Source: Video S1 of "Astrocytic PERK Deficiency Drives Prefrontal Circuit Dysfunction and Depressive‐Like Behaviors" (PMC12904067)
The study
The authors delete the endoplasmic reticulum stress sensor PERK from astrocytes in mice and examine astrocytes, synapses, neuronal activity in the medial prefrontal cortex (mPFC) and behaviour.

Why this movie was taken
It illustrates the two-photon recordings of layer 5 (L5) pyramidal neurons used to measure neuronal activity. The mouse is awake, carries Thy1-GCaMP6s (calcium sensor in excitatory neurons, brighter when calcium rises), and is imaged through an implanted microprism. Left panel, labelled in the frame: L5 pyramidal neurons (cell bodies). Right panel, labelled: L5 apical dendrites. Raw fluorescence is pseudo-coloured with the ImageJ "Magenta Hot" table (dark is low, bright is high). The caption describes a three-minute continuous recording, 180 frames in the file; the methods give about 1.07 frames per second. No clock or scale bar is printed. The caption does not say whether the animal is a control or a knockout, or whether the two panels were recorded at the same time.

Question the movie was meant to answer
How does calcium in the cell bodies and apical dendrites of these neurons behave over time in the awake mouse?

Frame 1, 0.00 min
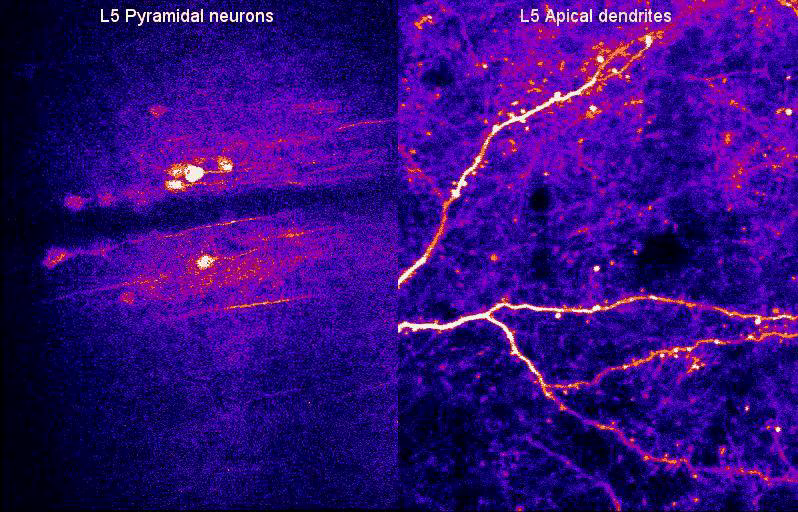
Layer 5 pyramidal neurons are the mPFC's main output cells: the soma integrates input and fires, while a long apical dendrite climbs toward the pia, branches and collects input on its spines. In these cells generally, action potentials open voltage-gated calcium channels at the soma and back-propagate into the dendrite, while synaptic input can open NMDA receptors or trigger dendritic calcium spikes. GCaMP6s reports the resulting calcium, but its slow decay and the roughly one-second sampling blur individual spikes. The study asks whether losing PERK in astrocytes, which help regulate synapses, alters this neuronal activity; the genotype here is not given.

At the start, calcium signal is uneven across the population. A small cluster of somata and one cell across the dark gap, probably a blood vessel, are bright, while neighbours are faint; roughly parallel processes, probably apical trunks, run past them in the prism's side view. In the dendrite panel, two processes are bright, and one splits into branches that dim distally. Small bright spots along them are probably spines; isolated spots could be spines, boutons or neurites crossing the plane. One frame cannot separate active calcium entry from high sensor expression, thicker processes or better focus, so the coming changes are the real test.

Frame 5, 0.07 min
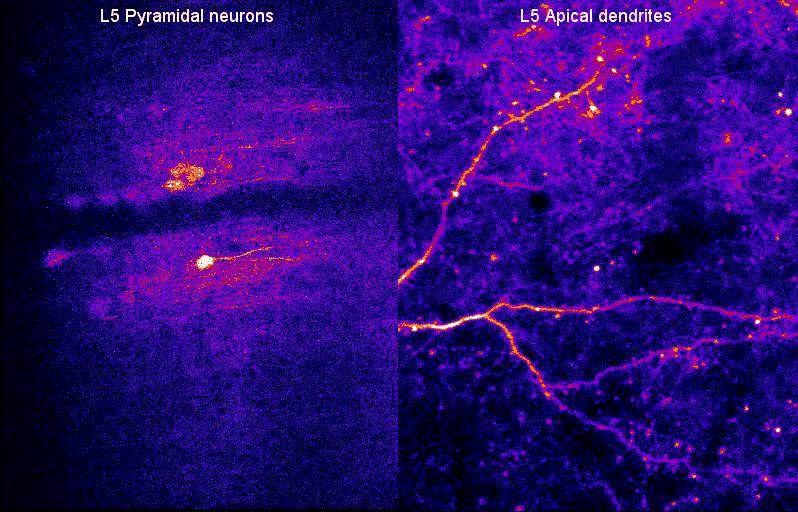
The bright dendrites are recovering from calcium events that began before the movie. Both trees fade over about four seconds along all their visible branches, so much of their initial brightness was calcium rather than sensor expression or focus alone. Tree-wide decay suggests back-propagating spikes or a dendritic calcium spike rather than input to a single spine. Pumps and exchangers are probably clearing the calcium, with GCaMP6s's slow unbinding stretching the decline. The trunks stay brightest, perhaps because thick processes clear calcium more slowly and hold more sensor. Several isolated spots barely fade, so they probably do not share this event.

The somatic cluster also quiets, but the cell across the gap brightens, dims, then brightens again as a thin process beside it, probably its apical dendrite, lights up. This fits renewed firing spreading into the dendrite, though the sampling cannot show which led. Neurons are thus active at different times, not as one synchronous population.

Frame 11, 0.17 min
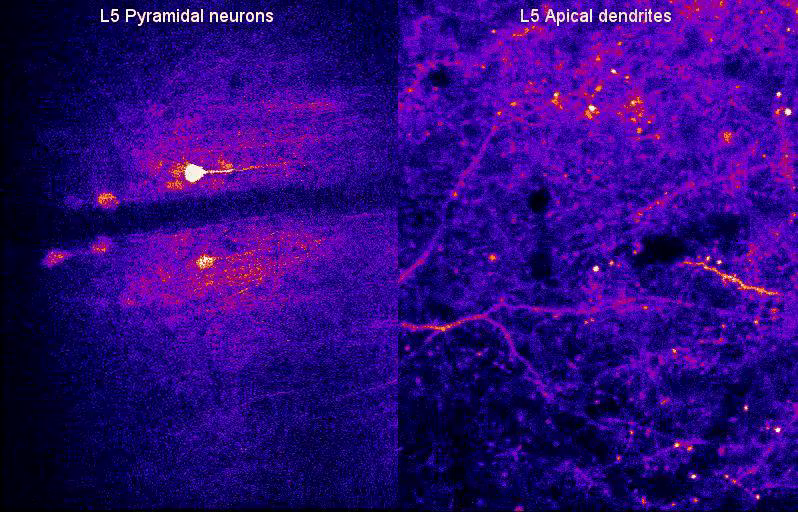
Activity passes from cell to cell, each neuron raising calcium in its own brief event. Below the gap, a soma and its trunk light together; about a second later other trunks flare, including some with no clearly bright soma in view, and largely fade within two to three seconds. Then one neuron in the upper cluster jumps to saturation between two frames, with its apical trunk, while adjacent somata stay moderate. This soma-plus-trunk pattern probably reflects a spike burst back-propagating, though dendritic spikes could contribute.

In the dendrite panel, the two earlier trees keep clearing calcium and their thin branches nearly merge with the neuropil. Meanwhile a separate segment beside the dark vessel-like gap builds up over three to four seconds along its whole visible length, with no travelling front. Repeated spikes or sustained synaptic input, summed by slow GCaMP6s, could explain that climb. A second dendrite and the surrounding neuropil also brighten, perhaps from wider input, although a small focus shift could add to this.

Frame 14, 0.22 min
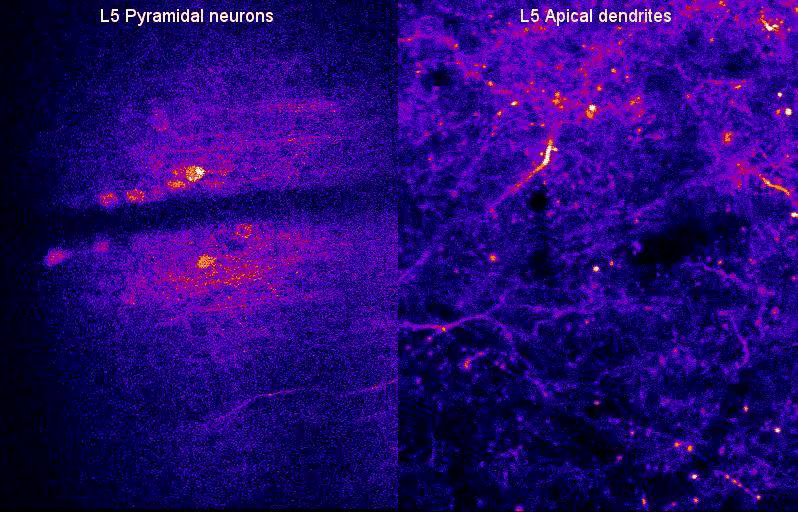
Calcium clears from the neurons that were just active while others take over. The saturated soma fades over about three seconds, but its apical trunk is nearly lost within two. This fits the thin trunk's larger surface relative to its volume, which lets pumps and exchangers empty it sooner, although saturation hides the soma's early decline. Another soma along the gap brightens, and a long thin process far from the bright somata lights up along its length, probably a dendrite of a neuron outside this plane.

In the dendrite panel, the segment beside the vessel-like gap decays over two to three seconds, as does the nearby neuropil. Meanwhile two distant segments jump to saturation within one frame, and a thin curved branch brightens modestly. The abrupt rise suggests a spike burst or dendritic calcium spike, unlike the earlier gradual climb. One segment stays bright for at least two more seconds but dims toward one end, perhaps from local calcium entry, thinning or leaving focus.

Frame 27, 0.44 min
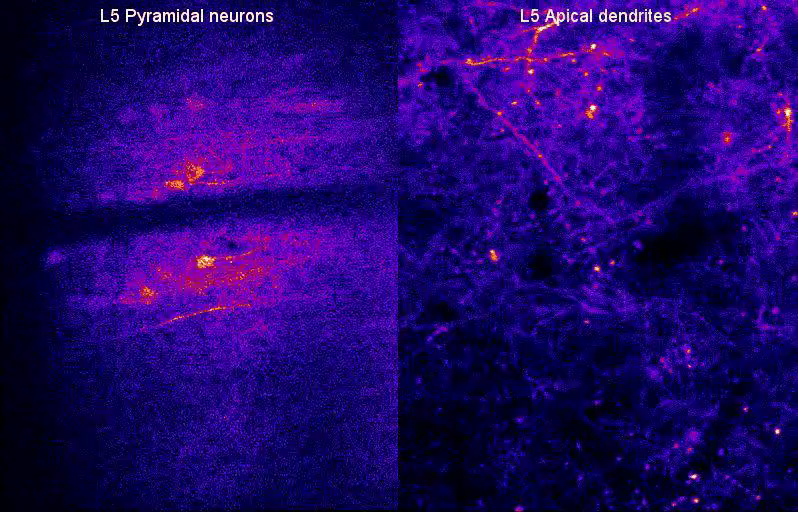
Individual neurons fire again after recovering, and some join in brief, partial co-activity. The soma below the gap brightens with its trunk three times within nine seconds, each burst stronger than the last and the third saturating. A remote thin process also disappears and relights, so both probably reflect repeated bursts rather than high sensor expression. Between the second and third bursts, two somata farther along the gap and one across it brighten together with long trunks. Shared input could recruit them, but one coincidence could be chance.

In the dendrite panel, the two saturated segments clear within about four seconds. A process elsewhere brightens next, and a crossing process or branch follows within about two seconds; both then stay bright for about ten seconds, longer than earlier events. This suggests repeated spikes or sustained dendritic calcium entry, with possible spines bright along them. A dendrite beside the vessel-like gap flares and fades within six seconds. A straight process appears at the end, but the neuropil texture changes too, so a focus shift may contribute.

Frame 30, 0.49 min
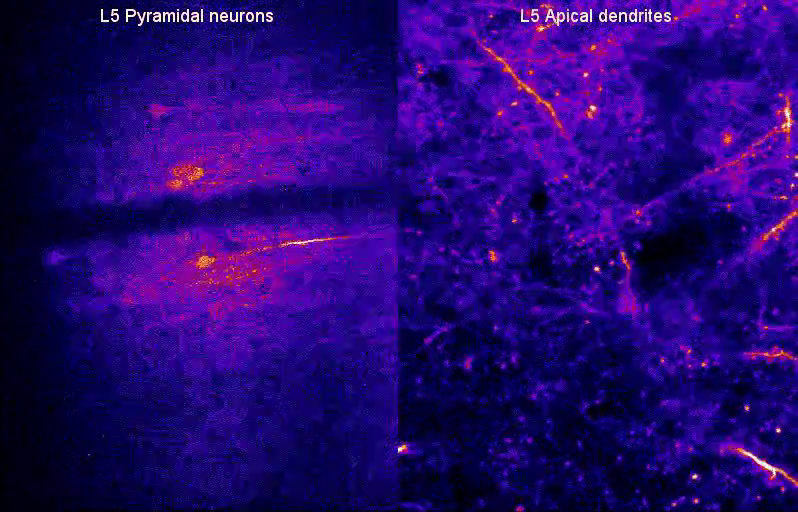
Several dendrites raise calcium nearly together, the broadest co-activity in this panel so far. The pair that stayed bright for about ten seconds fades as calcium clears. An oblique dendrite then jumps, while one far from it starts to rise. Within the next second the latter saturates, and at least four more segments flare, including one beside the vessel-like gap. The static spots stay in place and sharp, so a focus shift is unlikely to explain it. Shared input to several neurons, or a spike burst invading branches of one tuft, could. The straight process noted earlier also vanishes while these spots hold, making a brief calcium event more likely there than a focus shift.

In the soma panel, a long trunk below the gap saturates within one frame, brightest well away from the nearby soma, which does not brighten. This could be a dendritic calcium spike, but the trunk may belong to a neuron whose soma is out of plane. The upper cluster stays moderately active. Simultaneous recording is not established, so the two panels' events cannot be linked.

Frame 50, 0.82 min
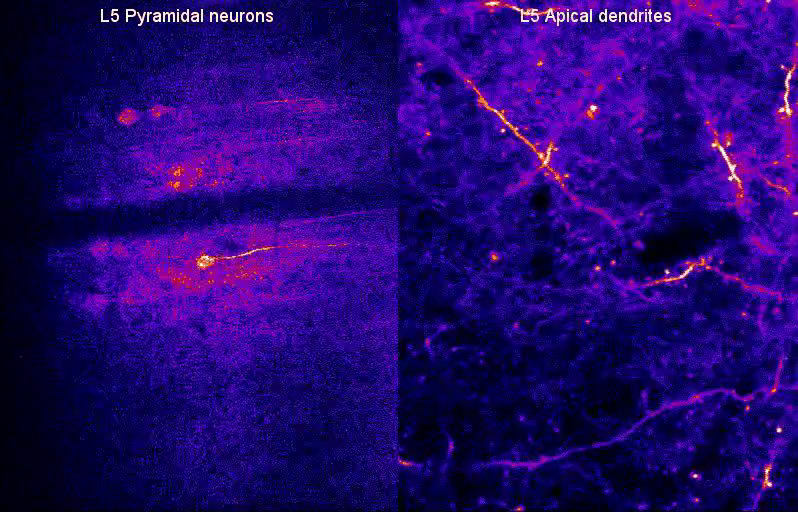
The broad dendritic co-activity ends as calcium clears, and a different set of dendrites takes over. The segments that flared together mostly fade within about six seconds; one oblique dendrite intensifies before declining, and the panel becomes fairly quiet. A long dendrite that had been indistinguishable from background then lights along its whole visible length, with a side branch, and about three seconds later has dimmed along all of it. This suggests a regenerative event, such as back-propagating spikes or a dendritic calcium spike, followed by clearance, and shows that dark regions contain silent dendrites. With it, the two distant segments that jumped together just before 0.22 min light together again, so their pairing may be more than chance. By the end, an oblique upper dendrite has reactivated and a process beside the vessel-like gap has brightened.

Somata keep taking turns: deeper cells light briefly, one with a long trunk. The repeatedly active soma below the gap peaks twice, the second time with its trunk bright from its base. That trunk's course differs slightly from the one that flared at 0.49 min, weakly favouring an out-of-plane neuron for that event.

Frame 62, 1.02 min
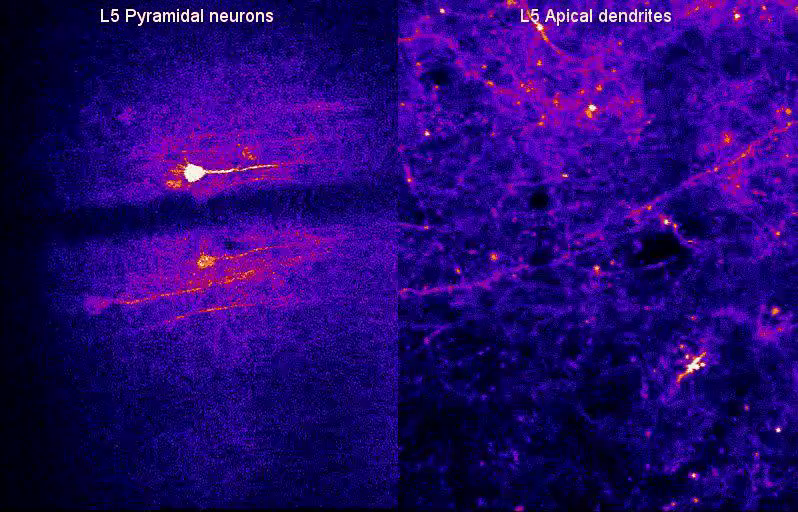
Neighbouring neurons above the gap fire in succession. One soma starts to brighten, saturates about two seconds later with its trunk, then declines over about four seconds. As it subsides, an adjacent soma jumps to saturation with its own trunk; it is the upper-cluster cell that saturated at 0.17 min, and it had been dim in the seconds before. Both may share input, but their separate timing suggests individually triggered spike bursts. Below the gap, a long trunk that flared briefly before 0.17 min does so again, brightest along the same stretch, and largely clears within two seconds, again without a bright soma. Repetition in place means a particular neuron fires again; its soma may be out of plane, or this may be a dendritic spike.

In the dendrite panel, the earlier active segments clear, and a straight process near the small dark hole lights abruptly, then decays over about six seconds. Later, a short, knobby segment saturates from darkness and stays bright for at least two seconds, probably a spiny dendrite crossing the plane. Long processes also appear as the vessel-like gap seems to shrink. Although many spots persist, a small focus shift probably contributes, so those processes are weaker evidence of calcium entry.

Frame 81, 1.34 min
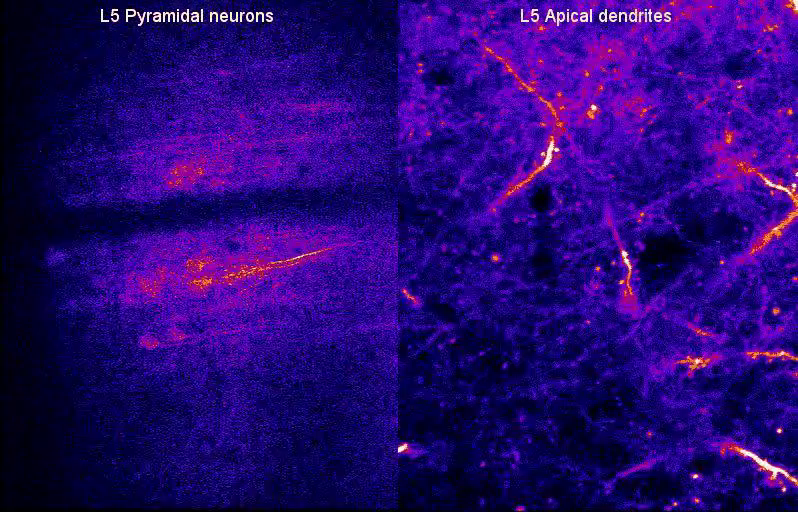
Dendrites fire in two waves of co-activity with a lull between, so such recruitment recurs. In the first, within about three seconds, a branched tuft, two long dendrites and at least two other segments brighten; static spots persist, making focus alone an unlikely cause. Most fade over six to ten seconds, slowest where tuft branches meet. After near-quiet, at least six segments flare within about three seconds. This second wave is different from the first but repeats much of the one at 0.49 min: the segment beside the vessel-like gap and those at the field's edge relight in place. A fixed group returning suggests branches of one tuft firing again, or neurons with a common input. The two distant segments paired at 0.22 min also light together once more, and the knobby segment relights where it had cleared.

Among the somata, activity stays sequential. A forked apical trunk saturates near its split and is lost within three seconds. In L5 neurons generally, this zone can generate dendritic calcium spikes, but back-propagating spikes remain possible. A deeper soma later lights with its long trunk. Below the gap, a soma touching the one that has fired so often then saturates and dims within about three seconds, while that neighbour stays moderate.

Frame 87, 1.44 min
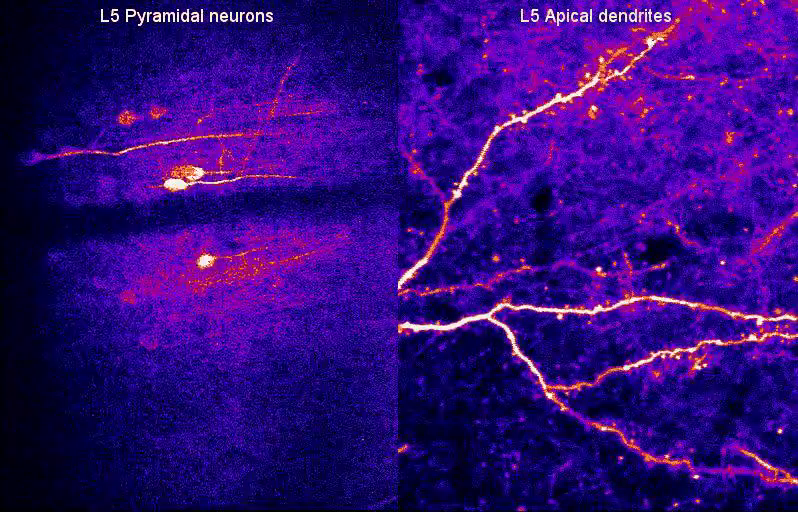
The branched dendritic tree that was bright at 0.00 min takes up calcium again, and its onset is now visible: an event shared by one cell's branches. From darkness, the parent dendrite, both daughters and a further fork light faintly within one frame, then brighten together over about two seconds, saturating along the parent and nearest branches. Nearby static spots persist, so focus is unlikely to explain it. Back-propagating spike bursts or a regenerative dendritic calcium spike could engage the whole tree; no travelling front is resolved at this sampling. The oblique dendrite that was also bright at 0.00 min rises with it, starting in the same frame along its thick end and saturating toward its far end a second or two later. The repeated partnership suggests branches of one tuft, or two cells with a common input. In visual-cortex L5 neurons, sibling tuft branches are almost always co-active (PMC6974354). The earlier wave's segments mostly fade.

The somata also overlap more than before. Two cells above the gap and a long trunk brighten at nearly the same time, then a soma below the gap saturates. One upper-cluster soma and then its neighbour follow about a second apart, the latter with its trunk. Staggered onsets suggest loosely coordinated bursts rather than one synchronous discharge; whether the two panels' surges coincide remains unknown.

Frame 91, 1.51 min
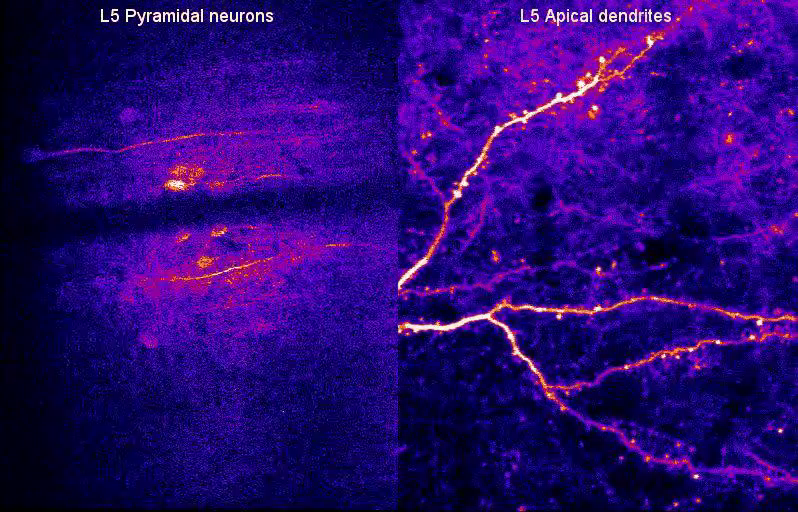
The branched tree is clearing the calcium it took up together, and the clearance is uneven. Over about four seconds its thin daughter branches and the far fork dim steadily, while the parent and the first stretch past the split stay near saturation, as expected if thinner branches, with more membrane per volume, extrude calcium faster. Saturation may hide an early decline in the parent. Small spots, probably spines, stay bright against the fading shafts, perhaps holding calcium behind narrow necks or receiving their own input. The separate oblique dendrite fades mainly toward its tip, and the neuropil darkens. A few faint processes appear as dark patches widen, so slight refocusing may contribute to both.

Somatic co-activity also breaks up. The soma below the gap loses most of its signal within about two seconds, while one upper-cluster soma stays saturated as its trunk dims. Two small cells beside the gap then brighten, and another long trunk lights within one frame without an obvious bright soma, so its neuron may lie out of plane.

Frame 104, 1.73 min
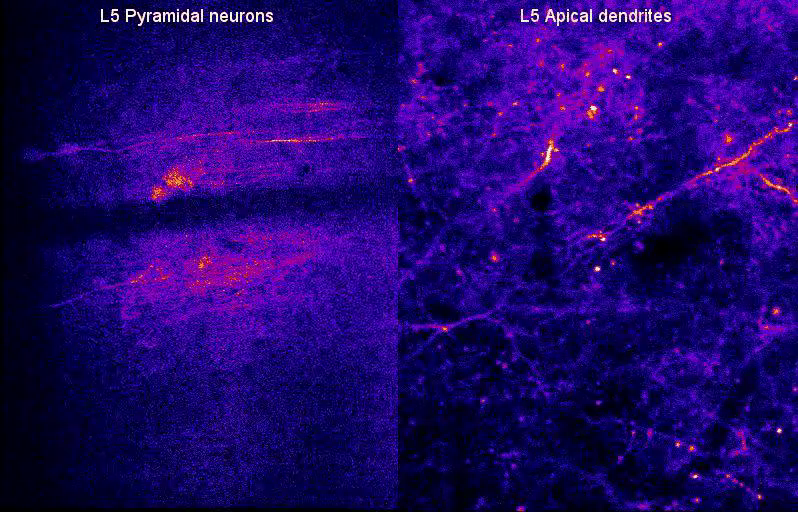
The branched tree returns to rest, its calcium cleared over about thirteen seconds. The far fork and daughters sink first, while the parent is still faintly visible at the end. The thin branches also started dimmer, so their earlier disappearance is only weak support for faster clearance there. Several spots dim with the shafts, consistent with spines sharing the tree-wide event; others outlast them, so they may be separately active spines or boutons. The oblique dendrite also fades. Dark patches widen, so refocusing may exaggerate the last losses.

Other dendrites then take over. A short segment flares and fades within about five seconds. Later, the segment near the small dark hole and its distant partner at the field's edge saturate together yet again, followed about two seconds later by a long process beside the vessel-like gap.

Among somata, the two small cells beside the gap quiet, while parallel trunks below it brighten and then fade. A deep neuron's long trunk relights about ten seconds after its earlier peak, with fine processes along its course, probably side branches, and stays brighter along its length than at its faint soma. This could be a dendritic spike, but the soma may be partly out of focus.

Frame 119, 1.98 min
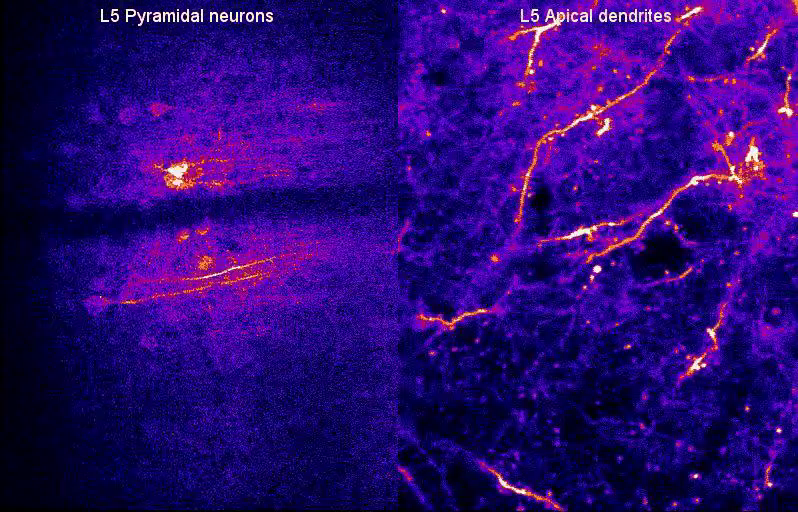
Groups of dendrites relight in fixed company. The segment near the small dark hole and its partner at the field's edge, which saturated together at 1.73 min, both go dark, then relight together about twelve seconds after their last peak and fade. This is at least their fifth joint event, so chance is very unlikely; branches of one neuron is the simplest reading, though strongly shared input is possible. Around it, the process beside the vessel-like gap peaks and clears over several seconds, as a crossing dendrite and two short segments take over.

Then, within about three seconds, at least six more segments brighten, several saturating along long stretches. Most belong to the wave of about 1.1 min, relit in place after nearly a minute, with some newcomers. Static spots persist, so a plane shift is unlikely to have produced it, although the vessel-like gap narrows and slight movement may add some signal. Shared input or tuft-wide spikes could recall such a group.

Somatic activity is staggered: a soma below the gap saturates with its trunk and declines as upper-cluster cells and a neuron above them light with theirs. The cluster remains bright as a deep soma and long trunk follow.

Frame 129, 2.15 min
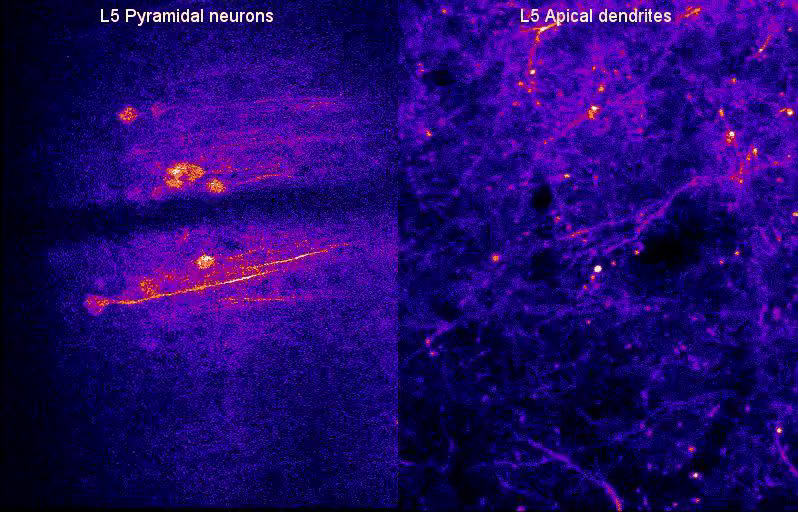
The dendrites end their broad co-activity by clearing calcium along whole branches. The long segments stay near saturation for about three seconds, then fade together over the next seven, while the knobby spiny segment starts sooner and loses its shaft before its brightest spots. The brief plateau and graded decay fit real calcium events, probably sustained or repeated spikes. As they fade, a separate branching process and one at the field's edge light and dim within about four seconds. The dark vessel-like gap widens then, so slight refocusing may add to their appearance.

The somata overlap more than the dendrites at this stage. One upper-cluster cell, the one that saturated at 0.17 and 1.02 min, does so again with its trunk; within about two seconds a cell above it and two adjacent somata below the gap follow with theirs. Staggered onsets again suggest loosely shared input. The deep neuron's trunk goes dark within two seconds, then relights continuously from its soma, now clearly brighter, favouring a soma-plus-trunk burst this time.

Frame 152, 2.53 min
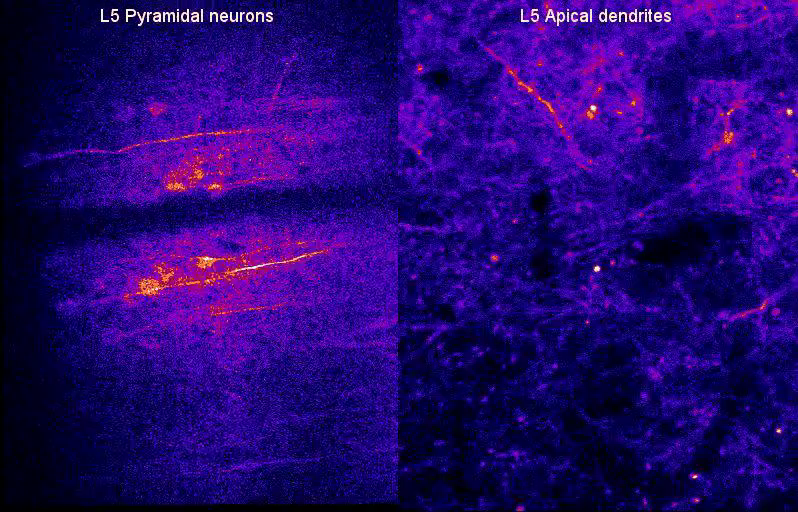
The somata return to firing in turn, then several become co-active after a brief lull. The deep neuron's soma peaks and fades as a neighbour saturates with its trunk. About five seconds later an upper-cluster cell saturates with its own. Its trunk is lost within roughly three seconds while the soma stays saturated, which fits faster calcium clearance in thin processes, though continued somatic firing could also hold it there. After near-quiet, somata below the gap brighten near a bright trunk, whose parent cell is unclear because neighbouring trunks overlap. Above the upper cluster, the deep neuron's long trunk that lit at 1.44 min and again about ten seconds later relights along the same kinked course, fainter than before and again brighter than its soma.

The dendrites show another brief wave: a curved dendrite and long processes beside the vessel-like gap saturate or brighten while static spots persist, favouring calcium entry over refocusing. It includes the segment near the small dark hole and its distant partner, once more together. Most fade within about seven seconds. A different dendrite then flares and decays, followed by a short forked segment that stays bright for at least four seconds, and finally a straight oblique dendrite. Shared input probably drives the wave; the later events look more cell-specific.

